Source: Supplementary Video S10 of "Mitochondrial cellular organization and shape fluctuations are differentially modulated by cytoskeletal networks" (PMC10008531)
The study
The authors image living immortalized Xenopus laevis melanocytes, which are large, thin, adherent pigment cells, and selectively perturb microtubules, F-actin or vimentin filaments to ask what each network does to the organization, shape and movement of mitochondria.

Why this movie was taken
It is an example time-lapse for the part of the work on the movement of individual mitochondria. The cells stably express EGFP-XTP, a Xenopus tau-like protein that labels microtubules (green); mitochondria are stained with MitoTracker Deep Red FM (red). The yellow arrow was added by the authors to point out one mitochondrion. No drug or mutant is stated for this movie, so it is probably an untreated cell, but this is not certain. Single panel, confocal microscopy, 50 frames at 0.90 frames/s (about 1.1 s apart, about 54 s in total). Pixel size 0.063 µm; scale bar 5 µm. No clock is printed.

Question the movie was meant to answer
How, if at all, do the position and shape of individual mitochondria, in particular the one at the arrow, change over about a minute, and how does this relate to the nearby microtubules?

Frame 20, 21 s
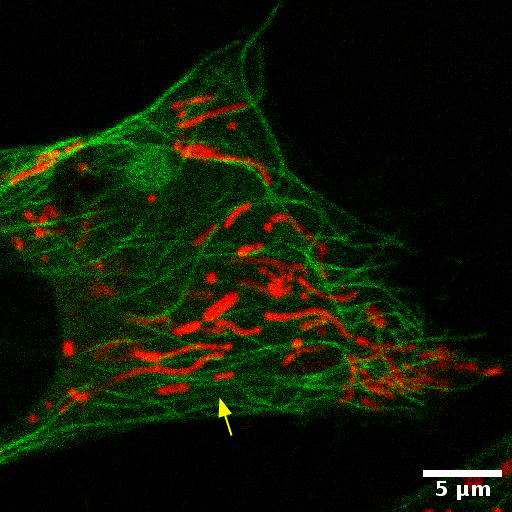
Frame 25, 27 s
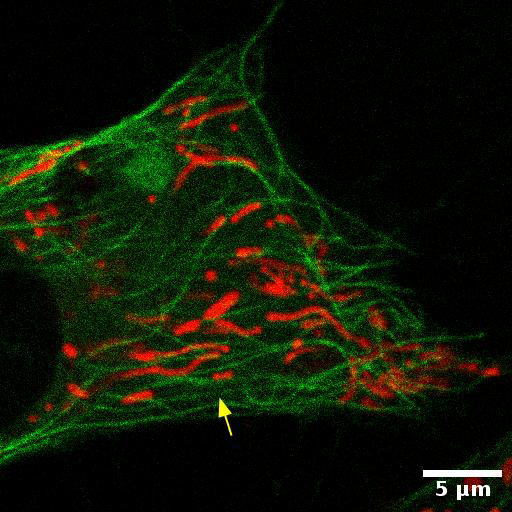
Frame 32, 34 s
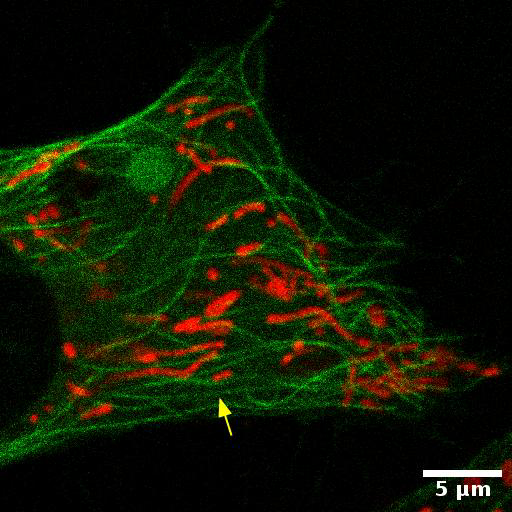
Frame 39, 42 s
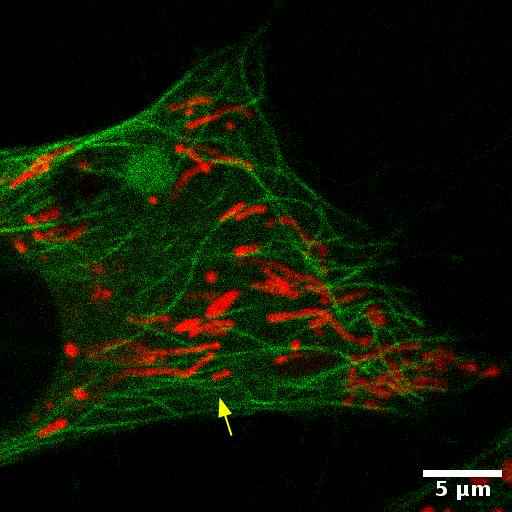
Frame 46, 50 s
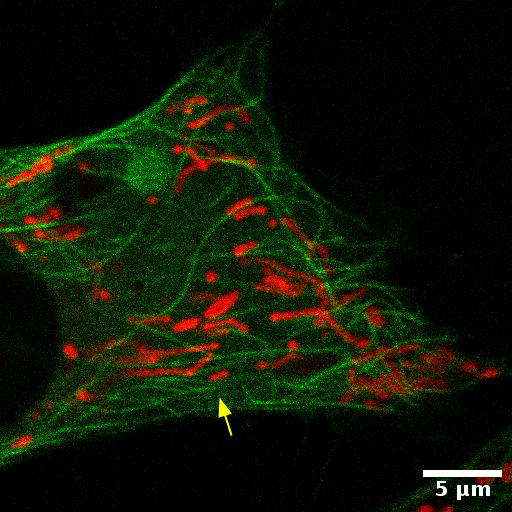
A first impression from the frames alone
The rod keeps its length through a long run, shortens as it slows, then re-extends from its rear when it stops. The rod that leaves the arrowed pair travels roughly 12 µm away from the protruding tip, mostly near 0.4 µm/s, at about 2.2 µm length. It shortens to about 1.5 µm only as it slows (42-50 s), then lengthens again from 52 s as its rear moves back toward the tip. Shortening late in the run fits a front that meets resistance while the rear is still pushed or pulled, followed by elastic recoil. Earlier work on these cells (PMC6013701) links shortening to minus-end-directed motion and to a following pause or reversal. The order slow, shorten, recoil suggests the shortening marks a rising load and could predict the stop. The mechanism is inference, and tilt out of focus could contribute.

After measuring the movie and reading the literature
Shrinking mitochondrion at run's end: focus loss confounds
In one cell, one rod-shaped mitochondrion travels about 12 µm, appears to shrink by a third as it stops and regrows as it backs up, but it also loses and regains light at its leading end, so the movie cannot say how much is real shortening and how much is tipping out of focus.

The test that would decide this, a z-stack, does not exist for the movie, and a substitute simulation could not separate the two main explanations. What follows concerns one rod in one cell.

A rod-shaped mitochondrion leaves the arrowed pair and runs about 12 µm away from the protruding tip in 36 s. It keeps a length of 2.0-2.2 µm at 0.5, then about 0.38 µm/s, shortens to 1.37 µm while slowing to near zero, and lengthens to 1.74 µm in the last two frames. The first reader's numbers are right. Two points of wording are not: slowing and shortening overlap, so shortening does not foretell the stop, and the ending is a reversal of both ends, the rear faster (-0.32 against -0.15 µm/s).

Compression in the focal plane, by itself, does not fit. A squeezed rod keeps its dye and brightens; this one loses about a third of its light after bleach correction (r = 0.95 with length over frames 34-50), its peak does not rise, and its leading end dims while the rear edge stays sharp. Neighbouring regions show no matching fall. Part of the rod therefore probably leaves the focal section.

How much is open. Simulated tilt alone fits about as well as tilt with a true 10-30% shrinkage, across a range of assumed axial resolutions. Some measurements speak against tilt alone: at frames 32-33 the front dims as strongly without any shortening, light and length are unrelated over frames 15-39 (r = 0.01), and the rear widens slightly.

Video S4 is the parent recording: S10 is its frames 100-149, labelled CTRL. In the next frames the front returns as a distinct bulb and the rod, about 2.05 µm long, stays nearly still for many seconds. A red-channel step of about 1.8-fold follows at frame 151, after recovery began.

The only independent run measured, in S9, does not repeat the order: 2.97 µm in mid-run, longest (4.07 µm) at the turn, about 3.4 µm after. There light also follows length (r = 0.89) but spans 16% against 27% for length, so some length change there may be real, and the focus reading is not extended to S9.

The paper calls these runs processive and, in what I read, does not analyse length. The same group has already reported rods that retract in retrograde runs, front slower than rear, ending at a pause or reversal. A real retraction here would be another case of that; only its late timing would be new, in one rod. Motor load, elasticity and microtubule polarity are untested.

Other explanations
1. In-focus compression with elastic recoil, no tilt (first reader). For: rear faster than front (0.25 vs 0.14 µm/s), ends at reversal, length regained. Against: about 30-40% of the light is lost and peak does not rise. About 7%.
2. Mixture: true retraction (10-30%) plus tilt or defocus. For: fits the simulation as well as tilt alone; matches PMC6013701. Against: nothing measured excludes it. About 40%.
3. Front drawn into a thin dim tube. For: tapered profile. Against: it returns in about 3 s as a full bulb. About 3%.
4. Bleaching, whole-field drift, gain step, edge truncation. Against: neighbours show no matching fall; the red-only step (about 1.8x, green unchanged, no gain in sharpness) is at S4 f150/151, after S10 ends. Below 1%.
Motor load as the cause is untested in all cases.

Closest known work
PMC6013701 (opened; same group and cell line, latrunculin-treated). Same: rods retract in about 80% of retrograde runs, rear about 30% faster than front, every retraction ends at a pause or reversal (33 of 33); its example contracts about 30% and regains its size in the opposite direction. Differs: retraction is measured over the run as a whole, here length is constant for about 27 s and falls only at the end, without latrunculin. It measures 2D length and calls the paths essentially bidimensional; I saw no integrated-brightness test in the parts read. What is left as new: only the late timing, in one rod.
PMC5482975 (opened at passages only): cargoes on microtubules move in 3D around obstacles; vesicles, not mitochondrial length.

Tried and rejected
My first report said focus loss explained most of the shortening (75%). The wider simulation could not separate tilt from tilt plus true shrinkage, so that claim was narrowed. A first fit at 50% of peak gave false length dips; fixed and 25% cut-offs were used. The first S9 tracking locked onto another mitochondrion; a boxed retrack replaced it. An S10/S4 offset of 96 was corrected to 99. A refocus at S4 f150/151 was rejected in favour of a red gain or laser step. A second rod in S10 (fr 1-11, 1.54 to 1.70 µm) does not shorten before its end is hidden at another mitochondrion.

